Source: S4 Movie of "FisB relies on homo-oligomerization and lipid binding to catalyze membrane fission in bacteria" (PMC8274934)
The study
FisB is a Bacillus subtilis membrane protein already known to be needed for the last membrane fission step when the mother cell engulfs the forespore during sporulation. The authors ask what controls where FisB goes in the cell, and one candidate they test is the cell wall synthesis machinery.

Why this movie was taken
It is the untreated condition in that test, to be set beside cells given fosfomycin (blocks cell wall synthesis) and cells expressing GFP-Mbl. It shows one cell cropped from a larger field (S3 Movie), strain BMB014, with mGFP-FisB induced by IPTG in growth medium (not sporulation medium), imaged on a 2% PBS agarose pad. Single grey channel: bright is mGFP-FisB. TIRF microscopy, 488 nm excitation, 100 ms exposure, 1 frame per second; 20 frames, 35 by 35 pixels. The caption gives a 5 µm scale bar. BMB014 movies were corrected for bleaching; whether this file was is not stated.

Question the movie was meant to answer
How is the FisB signal distributed in an untreated cell, and how, if at all, does it change position over time?

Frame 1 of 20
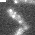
FisB is a single-pass membrane protein, mostly outside the cytoplasmic membrane. In sporulation, the mother cell makes it during engulfment, and it gathers at the thin membrane neck that must be cut to free the forespore. Here IPTG drives mGFP-FisB in growth medium, so this rod should have no engulfment neck to capture it, leaving FisB's behaviour on ordinary plasma membrane to be observed.

The wall-synthesis machinery is a plausible guide: in other work, it and MreB-family filaments such as Mbl travel around the cell circumference at tens of nanometres per second. If FisB rode with it, spots should cross the cell's width steadily in one direction over these 20 seconds; free diffusion would give irregular wandering, and anchoring would hold them still.

At the start, FisB is already unevenly distributed. Two strong foci lie toward one end of the rod, with a weaker one across the cell from the second, a further bright spot along the flank and fainter patches beyond. Dimmer signal between them is probably dispersed FisB or unresolved small clusters. The foci are probably oligomers, since FisB is known to self-associate, but diffraction hides their true size. Neighbouring cells are similarly patchy. One frame cannot reveal mobility.

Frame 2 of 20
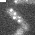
FisB clusters appear to be mobile within one second, and they do not move together. The strong focus on the near flank has moved along the cell's long axis toward mid-cell, while the next focus on that flank has moved the opposite way, so the gap between them has narrowed. The focus nearest the end shifted less and mainly sideways, and a bright spot in the neighbouring cell held its place, so whole-field drift does not explain this.

If these are the same clusters, the largest step is about a quarter of the cell's width, roughly 0.3 µm. In other work, wall-synthesis complexes average near 0.04 µm per second (PMC7468405), so this step is several times too long, and it runs lengthwise rather than around the circumference. This leans toward diffusion, but one step with coarse pixels cannot settle it.

The two spots on the opposite flank have brightened. FisB has probably moved into the thin TIRF layer or joined from the dispersed pool; noise may contribute.

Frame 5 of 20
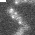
FisB clusters keep wandering independently, without a shared direction. The two foci on the near flank, which had closed up, now draw apart along the cell's length by about 0.25 µm each, one back toward the nearer end and the other away from it. The second of these held its lengthwise position and then made its whole move in the last second. The strong focus facing the first across the rod stepped slightly outward early and then stayed nearly in place.

That last-second move, near 0.3 µm, is several times farther than a wall-synthesis complex usually travels in a second. No focus has crossed the cell's width, but at wall-synthesis speed one would have covered only about 0.1 µm here, so that absence says little. The halting, opposing, lengthwise motion is the stronger reason to favour diffusion in the membrane.

The focus nearest the end broadened and now appears as two unequal spots, so it probably held more than one cluster. The weaker mid-cell spot has faded into a diffuse patch, perhaps by dispersing or leaving the TIRF layer; bleaching could add to the dimming.

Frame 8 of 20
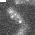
FisB clusters are still taking small, irregular steps, and some now go across the cell. The inner focus on the far flank stayed put for a second, then shifted over the next two seconds toward the focus facing it, by about a fifth of the cell's width. That is along the circumference, as wall synthesis would carry it, but at roughly 0.1 µm per second it is about three times the usual wall-synthesis speed. The cluster nearest mid-cell, however, stepped away and then came back past where it started, and the focus facing the first one jittered back and forth.

Reversal within one cluster is better evidence for diffusion than clusters moving in opposite directions, since MreB-family filaments are known to circle either way. It is not decisive, because occasional stops and reversals are also reported for MreB and its partner enzymes (PMC7468405), and several of these steps are under a pixel.

FisB near the end went from two spots to a broader, dimmer patch, probably unresolved clusters rearranging. A neighbour's bright focus also faded abruptly while the mid-cell focus stayed bright, so uniform bleaching alone cannot explain the fading; cluster loosening or movement out of the TIRF layer could.

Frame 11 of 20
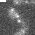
FisB's pattern is being reshuffled faster than one frame per second can fully follow. The two foci facing each other across the rod gave way within a second to one broad patch between them, then to a weak spot on the far flank and, by frame 11, to dispersed signal. They may have met briefly, but overlapping blur would look the same, and no brighter merged cluster remained.

Meanwhile the faint patch farther along the rod sharpened into a strong focus by frame 10, and FisB near the end condensed into a compact spot. Local brightening while other foci vanish rules out bleaching as the whole story. FisB is probably moving between clusters and dispersed pool, or clusters are entering and leaving the TIRF layer.

The older focus just beyond mid-cell dimmed and stepped about a third of the cell's width in the same second, then recovered its brightness and drifted only slightly. If it is one cluster, that burst, near 0.35 µm, far exceeds usual wall-synthesis speeds and was not sustained; part of it could come from the blurred, dim frame. The step toward crossing seen in frame 8 cannot be followed further, so it does not support directed transport.

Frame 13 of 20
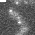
FisB clusters keep moving separately, but one now gives the clearest cross-cell shift so far. The focus near the cell end moves toward the opposite flank in two successive steps, totalling about a third of the cell's width, or roughly 0.3 µm in two seconds. That direction would suit a cluster carried by wall synthesis. The rate, near 0.15 µm per second, is about four times the usual wall-synthesis speed, however, and two steps of this size can also arise by diffusion.

The focus that formed at mid-cell and the older one beyond it instead shift lengthwise, away from that end, by about 0.3 and 0.2 µm. Circumferential wall-synthesis complexes would not carry them that way, and a neighbour's steady spot argues against whole-field drift.

FisB signal also fluctuates cluster by cluster. The mid-cell focus stays bright for a second, then fades sharply, while the next one dims and recovers as a wider spot. Probably FisB disperses and regathers, or membrane clusters shift within the TIRF layer; noise may contribute.

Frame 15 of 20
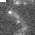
FisB clusters reverse direction along the cell, which is hard to reconcile with a steady ride on wall-synthesis complexes. The mid-cell focus continues away from the bright-focus end for one second, then, if the dim spot left there is the same cluster, steps back past its starting position. The focus beyond it holds nearly still, then shifts toward that same end by roughly 0.25 µm. Both had been moving the other way in the last note, while a neighbour's main focus stays almost in place, so drift is unlikely.

The end focus moves little at first, then takes an oblique step of about 0.2 µm, with its net shift mainly across the cell. It has kept the same cross-cell direction since frame 11 and has now passed the rod's midline, some 0.55 µm in four seconds. Taken alone, this is the most directed run so far, but it is several times faster than wall synthesis usually moves, and its uneven pace also fits diffusion.

FisB at mid-cell brightens and stretches, then fades into the tip of a diffuse band, and the focus beyond also dims. The end focus stays strong, so uniform bleaching does not explain this; clusters are probably loosening or shifting within the TIRF layer.

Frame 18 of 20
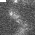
The FisB cluster near the cell end pauses in its movement across the rod. It stays nearly in place for two seconds, then shifts lengthwise toward mid-cell by roughly 0.3 µm within a second, growing dimmer and elongated. The pause alone decides little, since wall-synthesis proteins are also seen to stop and restart, but a fast axial step is not how they travel and fits diffusion better.

FisB at mid-cell regathers into a compact focus, displaced obliquely, within one second, then dims and spreads into a broad patch. The focus beyond it sharpens at the same time, vanishes in the next second and returns as a faint streak near its old place. Bleaching cannot explain such recovery; exchange with dispersed FisB or movement through the TIRF layer could, though the faint streak is close to noise.

The neighbour's main focus now moves too, by roughly a third of a micrometre, while the rods themselves hold still. FisB is therefore mobile in that cell as well, and whole-field drift does not explain the steps here.

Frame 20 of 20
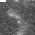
FisB ends the movie still in separate, shifting clusters. The end focus resumes its crossing, stepping mainly across the rod by roughly 0.2 µm in one second, then nearly stalls as it dims and spreads. Since frame 11 it has gone from one flank to near the other, about 0.8 µm, and is the only cluster here with a lasting circumferential shift. Its pauses, lengthwise jump and rate near 0.1 µm per second fit continuous wall-synthesis transport poorly, and a random walk with steps of this size could produce such a run.

The faint streak beyond mid-cell was probably real FisB: signal there moves across the cell and broadens, then steps partly back and lengthwise while sharpening into the brightest focus in this rod. Meanwhile FisB in the broad mid-cell patch resolves into smaller spots, probably regathered or newly separated clusters, though they are faint enough that noise could shape them and identities are uncertain.

Overall, the movie favours irregular, diffusion-like motion of FisB clusters. Whether wall synthesis affects it at all needs tracking of many cells and the fosfomycin and GFP-Mbl comparisons.

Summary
FisB is a membrane protein that self-associates. Here it is made by IPTG induction in growth medium, so it lies on ordinary plasma membrane with no engulfment neck to capture it. At the start (0 s), it forms several foci plus a dimmer, dispersed or unresolved pool. Over the first 4 s the foci shift separately, by up to about 0.3 µm in a second. By 10 s (frame 11) the two foci facing each other across the rod have given way to diffuse signal, while compact foci shine near the end, at mid-cell and just beyond. From 10 to 14 s the end focus moves past the midline toward the opposite flank and the mid-cell focus fades. By 19 s the end focus is broad and dim, smaller faint spots occupy mid-cell, and the focus beyond is again the sharpest. Rod signal above background falls by more than half, consistent with bleaching; the background meanwhile rises, as if frames were rescaled, so the true loss may be larger. Local recoveries suggest FisB also regathers or clusters re-enter the TIRF layer. Steps look diffusion-like: irregular, often reversing and uncoordinated.

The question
FisB is distributed as separate membrane foci over fainter signal, along about two-thirds of the rod, and the foci move (frames 1, 5, 11). Steps average roughly 0.1 µm per second both along and across the cell, whereas wall-synthesis complexes average about 0.04 µm per second, mostly across it (PMC7468405). Reversals (frames 5–8, 13–15) and lengthwise steps (13–18) argue against steady circumferential transport; pauses alone do not, because wall-synthesis proteins also stop and restart. The main exception is the end focus, which crosses about 0.8 µm toward the opposite flank (11–19, near 0.1 µm/s). A random walk with its step size would do this roughly one time in eight, so it needs no motor, but directed episodes are not excluded. In the companion fields, FisB foci spread about as far in three seconds with fosfomycin as without, and clearly farther than GFP-Mbl spots; that supports the same reading, although spot linking there is approximate. The movie answers distribution clearly and movement partly. Identities are uncertain. Distances use the scale of the parent field, where the 5 µm bar fits; the bar in this crop is about 1 µm. This movie alone cannot show independence from wall synthesis.

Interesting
1. The focus beyond mid-cell flickers but remains within roughly 0.3 µm of its average position (frames 1, 5, 11, 15, 20), and its displacement stops growing after a few seconds. An unconfined walk with its steps would stay within that axial range less than one time in ten. FisB may be confined there, perhaps by a local membrane or wall feature, or mistaken identities may hide wandering. Confidence: low to moderate. Test: faster single-particle tracking, mean-squared displacement, and a membrane or septum marker.

2. FisB foci fade and reform within seconds (frames 8–11, 15–20). Clusters may exchange with a mobile pool, though focus shifts and noise could mimic this. Confidence: low. Test: photobleach single foci, or use two-colour FisB and a uniform membrane marker in TIRF.

3. Strong foci occupy about two-thirds of the rod, while the remaining third, toward the cell it touches, shows only diffuse signal (frames 1, 11, 15). This could reflect real asymmetry, uneven contact with the coverslip, or a separate compartment or cell there. Confidence: low. Test: three-dimensional imaging of many cells with a membrane dye.

